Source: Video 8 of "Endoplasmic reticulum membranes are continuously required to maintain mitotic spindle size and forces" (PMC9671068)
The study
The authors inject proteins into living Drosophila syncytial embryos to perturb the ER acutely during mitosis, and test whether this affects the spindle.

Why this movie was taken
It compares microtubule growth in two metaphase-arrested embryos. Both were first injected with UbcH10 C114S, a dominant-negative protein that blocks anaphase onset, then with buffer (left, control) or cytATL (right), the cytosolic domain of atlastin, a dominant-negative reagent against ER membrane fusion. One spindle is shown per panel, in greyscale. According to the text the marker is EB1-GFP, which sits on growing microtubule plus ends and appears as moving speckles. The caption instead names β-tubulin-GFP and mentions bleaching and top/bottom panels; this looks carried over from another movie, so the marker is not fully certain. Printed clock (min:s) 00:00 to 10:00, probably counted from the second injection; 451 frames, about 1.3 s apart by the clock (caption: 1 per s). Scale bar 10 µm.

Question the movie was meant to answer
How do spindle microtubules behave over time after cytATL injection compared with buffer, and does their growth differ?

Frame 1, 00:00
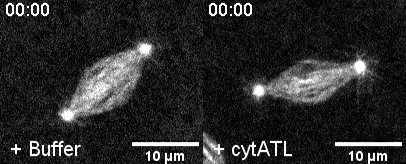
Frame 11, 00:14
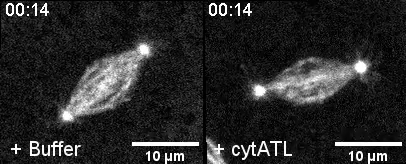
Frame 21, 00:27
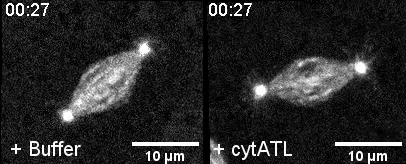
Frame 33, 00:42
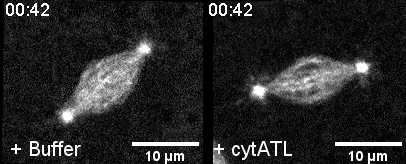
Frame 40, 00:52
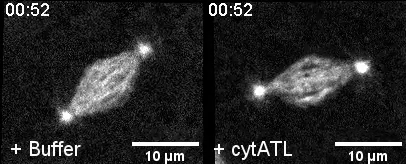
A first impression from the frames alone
The spindle loses much of its area while plus-end growth speed stays the same. Seen, from the notes' measurements: the equatorward stream is about 0.31 µm/s under cytATL and 0.30 in buffer, and it changes little from first to last quarter. Over the same time the total signal in the central body falls by about 45% under cytATL and 23% in buffer. Signal per area falls similarly in both, so the cytATL loss is mainly of area at roughly kept density. Established: microtubule mass depends on nucleation and lifetime as well as on growth speed. Inference: ER perturbation probably acts on nucleation, lifetime or anchoring, or limits the volume available, rather than on polymerisation speed.

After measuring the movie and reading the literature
Spindle shrinks, but its microtubules grow at normal speed
In the one fly-embryo spindle filmed after its surrounding membrane network was disturbed, the visible spindle area fell by nearly half in ten minutes while its microtubules kept growing at about 0.3 micrometres per second, as the source paper already reports from more spindles.

The observation holds, for one spindle per condition. The cytATL spindle body shrinks from about 51 to 28 µm² in ten minutes, narrower and shorter, while the buffer spindle loses about 11%; five thresholds agree. Signal per area falls 12% under cytATL and 16% in buffer, so the extra loss of total signal is mainly loss of area. In Video 6, area fell in 16 of 16 tracked cytATL spindles and in 7 of 11 buffer spindles; in Video 7, all 8 cytATL spindles are smaller than all 8 buffer spindles. Kept density is less secure: per-spindle signal per area falls slightly more under cytATL in Video 6 (median ratios about 0.90 and 0.95), and is 18% lower than buffer in Video 7, with unknown display scaling.

Plus-end speed goes from 0.311 to 0.295 µm/s under cytATL and from 0.304 to 0.281 in buffer. The cytATL ratio is 0.95 [0.87-1.03], and a planted 20% slowing is detected. The speed is close to the published 0.256 µm/s for control syncytial embryos (PMC3898610). The comet-density index does not change as it does when synthetic density is cut to 55%, but the synthetic comets are much higher in contrast and the index also responds to speed, so this is supportive only.

The interpretation is partly supported. Growth speed is not what changes detectably. Lifetime is disfavoured by the paper's FRAP half-times (10.7 and 10.1 s); my own attempt to time recovery failed. Nucleation, anchoring and volume are untested. Fewer births at kept turnover would follow from any cause that makes the spindle smaller. The authors favour a mechanical role for pole-side ER, which pole detachment fits (Fig. 4F); the narrowing fits it less well. Blocking augmin raised astral comet speed in cold-treated embryos; no rise occurs here, which argues weakly against a branching defect.

The finding is the paper's own. The abstract states smaller spindles without significant change in microtubule dynamics, and Fig. 4D, E, H and I plot size, turnover and EB1 speed. What is added is small: density measures and a pole-to-body ratio that doubles, in one spindle with saturated poles. A 2025 paper reports the same combination in stem cells, with mass shifted to the poles (PMC12173940). The published speed axis, about 0.7 µm/min, disagrees some 25-fold with the movie and is probably mis-scaled, without affecting the comparison.

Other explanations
1. Mechanical: pole-side ER anchors or tensions the spindle. For: pole detachment and splitting (Fig. 4F,G), pole distance falling with body length, slower poleward chromatid movement; preferred by the authors. Against: width also falls about 28%, not predicted by simple axial slackening. About 0.45; untested here.

2. Lower nucleation in the body. For: constant speed, turnover and density. Against: anti-Dgt6 (augmin) in cold-treated embryos of this type raised EB1 speed on astral microtubules from 0.256 to 0.645 µm/s (PMC3898610); no rise here. Different microtubules and treatment, so weak. About 0.25; untested.

3. Shift of microtubule-making to poles and asters. For: pole/body ratio doubles, poles do not fade as in buffer. Against: absolute pole signal is flat (65 to 66 thousand units) beside a body loss of about 139 thousand, cytATL aster signal first falls (25 to 20) before reaching 32 and buffer asters also rise (13 to 16), poles saturate, and the ratio must rise when the body shrinks. 1 spindle. About 0.15.

4. Tubulin dilution after the ER envelope opens. Predicts slower growth; none beyond about 13%, and a smaller dilution is not excluded. About 0.05.

5. Shorter lifetime. Against: paper's FRAP, comet persistence over 5 s. About 0.05.

6. Bleaching, focus or threshold artefact. Against: five thresholds, tubulin movies. About 0.05.

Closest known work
Nearest: PMC9671068 (source, opened) reports the same finding with more spindles. What is left as new is only the signal-per-area and comet-density index and the pole/body ratio, in 1 spindle.

PMC12173940 (opened): spindles in neurally differentiating stem cells up to 24% smaller in volume, EB1 speed 0.26 µm/s in both states, FRAP half-times 11.1 and 9.7 s, unchanged density, mass shifted to the poles. Same combination; differs in cell type and cause, no ER perturbation.

PMC10690056 (opened): Rab1 loss in the same embryos gives 'mini-spindles' with ER over-accumulation, intensity normalised to area down about 30%. Density differs.

PMC5814149 (opened): Xenopus-extract spindle size set by autocatalytic nucleation; speed much the same while size changes, there with lifetime.

PMC3898610 (opened): control EB1 speed 0.256 µm/s in syncytial embryos, raised by anti-Dgt6.

PMC12495482 (opened): ER forced into C. elegans meiotic spindles widens them.

PMC4154291 (abstract only): KLP10A loss changes oocyte spindle length, not growth rate.

PMC3069073 (opened): no EB1 growth speed in the passages returned.

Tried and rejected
Slowing above about 13%: rejected for this one spindle; the method recovers a synthetic 20% slowing.
A comet-density fall as large as the area loss: not seen (0.87 [0.70-1.04] against 1.59), with the contrast caveat.
Lag-1 speeds (about 0.23 µm/s): not used, probably biased toward zero by noise and static structure; lags above 4 noisy.
First synthetic set: contrast far too high; rerun set still too high.
V7 half-times: failed, smoothing bug, not evidence.
V6 edge spindles leave the plane or fragment, so medians used.
Threshold artefact: rejected.

